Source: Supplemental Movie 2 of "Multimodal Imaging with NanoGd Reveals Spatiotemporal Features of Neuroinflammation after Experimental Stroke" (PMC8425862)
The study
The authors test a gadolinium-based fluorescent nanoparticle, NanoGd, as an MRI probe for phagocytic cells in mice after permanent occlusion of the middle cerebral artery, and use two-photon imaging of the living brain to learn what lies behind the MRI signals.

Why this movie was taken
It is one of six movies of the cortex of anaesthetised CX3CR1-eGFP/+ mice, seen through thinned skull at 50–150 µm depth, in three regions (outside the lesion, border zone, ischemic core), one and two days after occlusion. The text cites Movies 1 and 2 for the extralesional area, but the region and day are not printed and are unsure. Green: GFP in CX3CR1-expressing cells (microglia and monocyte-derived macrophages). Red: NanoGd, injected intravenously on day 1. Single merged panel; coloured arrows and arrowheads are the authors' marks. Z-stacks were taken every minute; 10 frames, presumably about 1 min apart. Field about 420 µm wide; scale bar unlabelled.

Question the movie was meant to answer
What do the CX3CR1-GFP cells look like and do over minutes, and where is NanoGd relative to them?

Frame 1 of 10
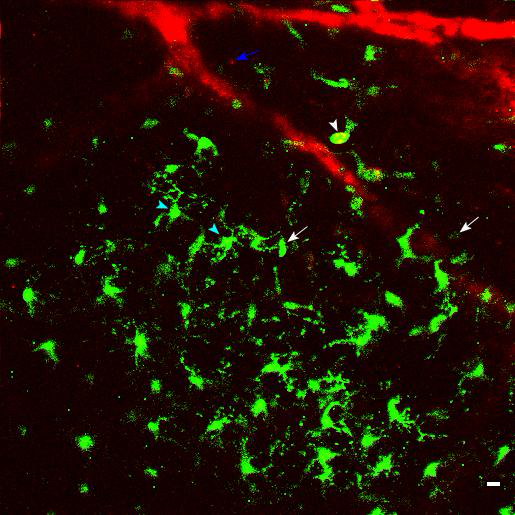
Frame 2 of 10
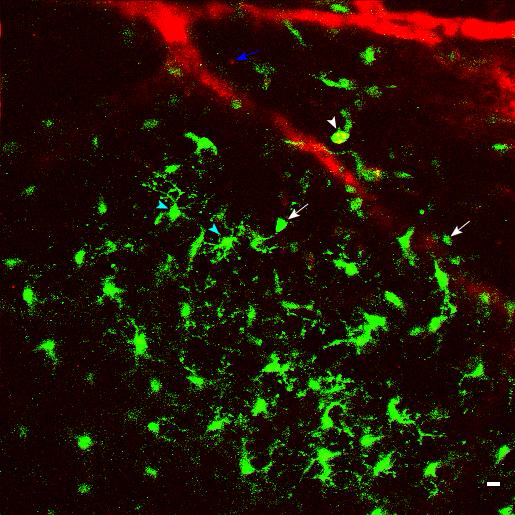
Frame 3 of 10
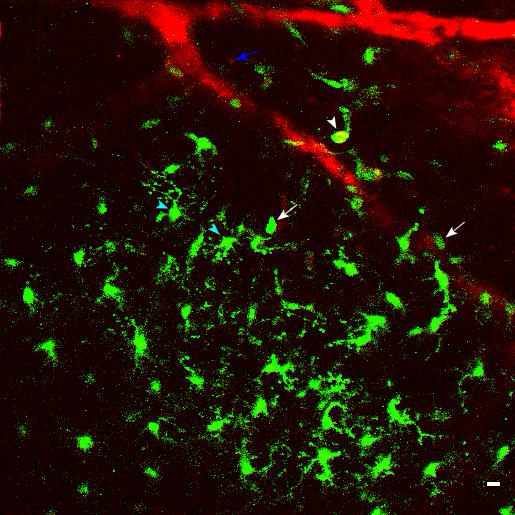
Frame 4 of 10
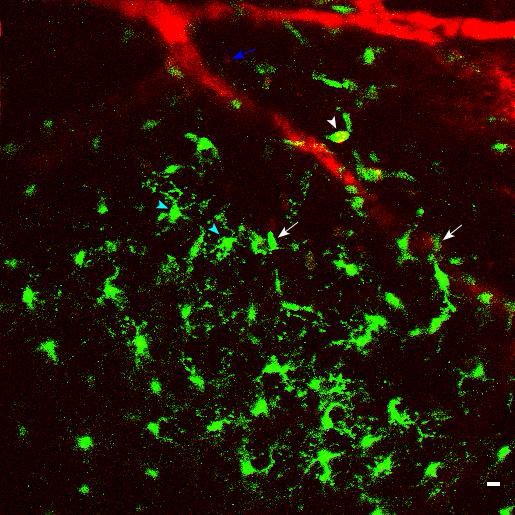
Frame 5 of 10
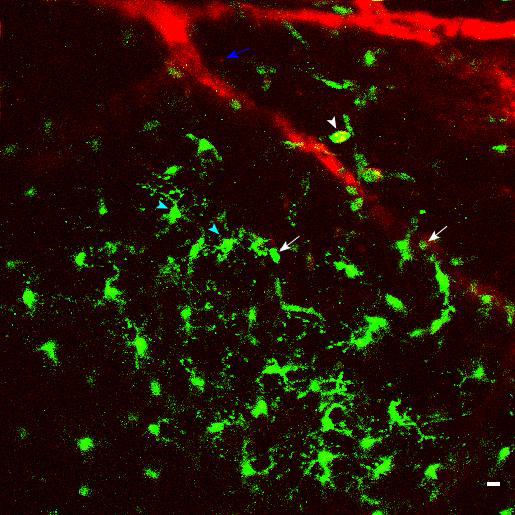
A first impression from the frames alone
After each reversal the fast cell returns along a path offset from its way out, which argues against confinement to one narrow capillary. Seen: the cell goes out and turns back twice (frames 1-5 and 6-10). My estimates from the contact sheet put the first return leg (frames 3-5) about 8 µm to the side of the outward leg (frames 1-2). The second return (frames 9-10) lies about 3-10 µm to the side of the outward leg (frames 6-8). Nearby somata drift only about 2 µm. Known: an unbranched cortical capillary is only about a cell's width across, so a cell reversing inside one should retrace its path. Inference: the track fits search in tissue, a perivascular space, a wider vessel or a capillary junction better than patrolling in one straight capillary. This bears on the location question the notes left open. If the cell is monocyte-derived and in tissue, it would be an early entrant; if it is a resident microglion, it moves unusually fast. Offsets of one body width, a projected z-stack and a possible swap of cells limit confidence.

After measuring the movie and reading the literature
Fast immune cell doubles back beside its path
In the living mouse cortex two days after a stroke, one small fast green immune cell (1 of 1 tracked) turned back twice in ten frames and returned about one cell-width to the side of its way out, which fits poorly with a single narrow capillary but does not show where the cell is.

The test that would place this cell, a 3D track against a labelled vessel wall, cannot be run here. What follows is one cell and two returns.

The geometry holds. A compact GFP-positive cell moves among ramified microglia that stay put. After drift correction it goes up (frames 1-2), steps sideways, comes down (3-5), swings right (6-8) and comes back (9-10). In 2 of 2 returns it runs beside the way out, by 7.8-8.4 and 6.3-10.1 µm, while three static controls jitter with SD 0.3-0.7 px and range at most 3.0 px. It averages 11.3 µm/min over 101 µm and ends 19 µm from its start. The first turn is two right angles, only the second a sharp reversal, and the first outward leg is two points.

A single narrow capillary fits poorly, but offset by one body width in a projection does not exclude it. The day-1 movie shows a dim NanoGd band, 18-21 µm wide, near the first loop. Placed on day 2 with six registration windows it never holds all ten positions and at most five; mostly it holds the first return but not the outward leg. That weakens one wide vessel as the answer, but depths differ between days and vessels can be unfilled. I favour a site outside the blood only slightly.

In the core (Movie 3), 2 of 3 arrowed cells also wander to and fro, more slowly, and come back to within about 1 µm of earlier path; none shows the same offset on every return. To-and-fro motion is thus common here, the offset is not shown to be.

Red carries a copy of the cell at its previous position in 7 of 7 frames 2-8, not clearly in 9-10. Five of five other movies have their red peak with no lag, and red frames 1 and 2 are near duplicates. A one-frame shift of red in this movie is likeliest, and it would support a single cell. Against it, red drift of static microglia follows green without lag, and no second moving cell could test it. A following red cell remains possible.

The paper arrows such cells, calls them likely recruited macrophages in vessels or perivascular spaces, counts them, and finds few with NanoGd outside the lesion; it plots no tracks. Patrolling monocytes make loops and hairpins at such speeds inside vessels, and crawl both ways in CNS vessels. A new case of a known kind, n = 1.

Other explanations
(a) Patroller in a wider or branching vessel, about 30%: for, band near loop 1, published loops and hairpins at 9-17 µm/min; against, band holds at most 5 of 10 positions and no loop 2 position except, in one window, frame 6.
(b) One narrow capillary plus projection or residual distortion, about 25%: for, 2D projection, 1-min sampling, two-point first leg, right-angle first turn; against, drift and jitter measured, 2 of 2 returns offset. 
(c) Swap of two cells, about 5-10% (overlaps the others): against, one bright compact cell per frame at this site, and a red copy of the same path in 7 of 7 frames 2-8; for, the largest step (18.7 µm) is the first leg.
(d) Resident microglion, about 5-10%: against, compact and 11 µm/min among stationary ramified cells; no marker, so untested.
(e) For the red spot: one-frame channel offset in assembling the movie, about 75%; a second GFP-negative cell following, about 10-15%; codec or other processing, the rest. Against the offset: red drift in the lower microglial field follows green at lag 0, not lag 1 (green-to-red crosstalk could do this but was not tested), frames 9-10 lack a clear copy, and no second moving cell in Movie 2 could be tested (too few pixels). Against a codec ghost: no green ghost, and 9 white-arrow comparisons show no consistent red ghost, although one (frame 8) is +8.

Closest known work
Nearest: PMC5742122 (opened by passages), review: patrolling monocytes make hairpins, loops and waves in microvessels at about 9-17 µm/min. Same motion and speed; intravascular, and kinetics from dermis, mesentery, kidney and arteries.
PMC8485030 (opened by passages), review: looped, flow-independent crawling in microvessels, brain included.
PMC5332504 (opened by passages): CX3CR1-GFP crawling in spinal cord vessels in EAE, 20-35% against flow, tracks plotted; different disease, labelled lumen.
PMC9128835 (opened by passages): labelled leukocytes crawl both ways in venules after microstroke; no extravasation seen.
PMC8421302 (opened by passages): CX3CR1/CCR2 two-photon after stroke; lineage, no minute-scale tracks in the passages read.
PMC5097435: title and abstract only.
Left as new: one measured offset-return track of a CX3CR1-GFP cell outside the lesion on day 2, location unknown.

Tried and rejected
Drift as cause: rejected. Lumen search on day 2: nothing clear, but a negative is weak for poorly filled vessels. My earlier statement that the day-1 band could hold both legs of loop 1 is narrowed: with six registration windows 4 give frames 3-5 only, 1 gives frame 4 only, and only the whole-frame fit (lowest correlation, r 0.67) gives 1 and 3-6. Automatic linking failed: it did not return the target among the fastest tracks; replaced by centroid tracking from hand-read starts in Movie 3, not drift-corrected there (drift at most 0.4 px). First lag test gave no pixels in Movie 2; redone. One registration script errored. Red-versus-green drift went against a one-frame lag in the lower field and was uninformative in vessels.

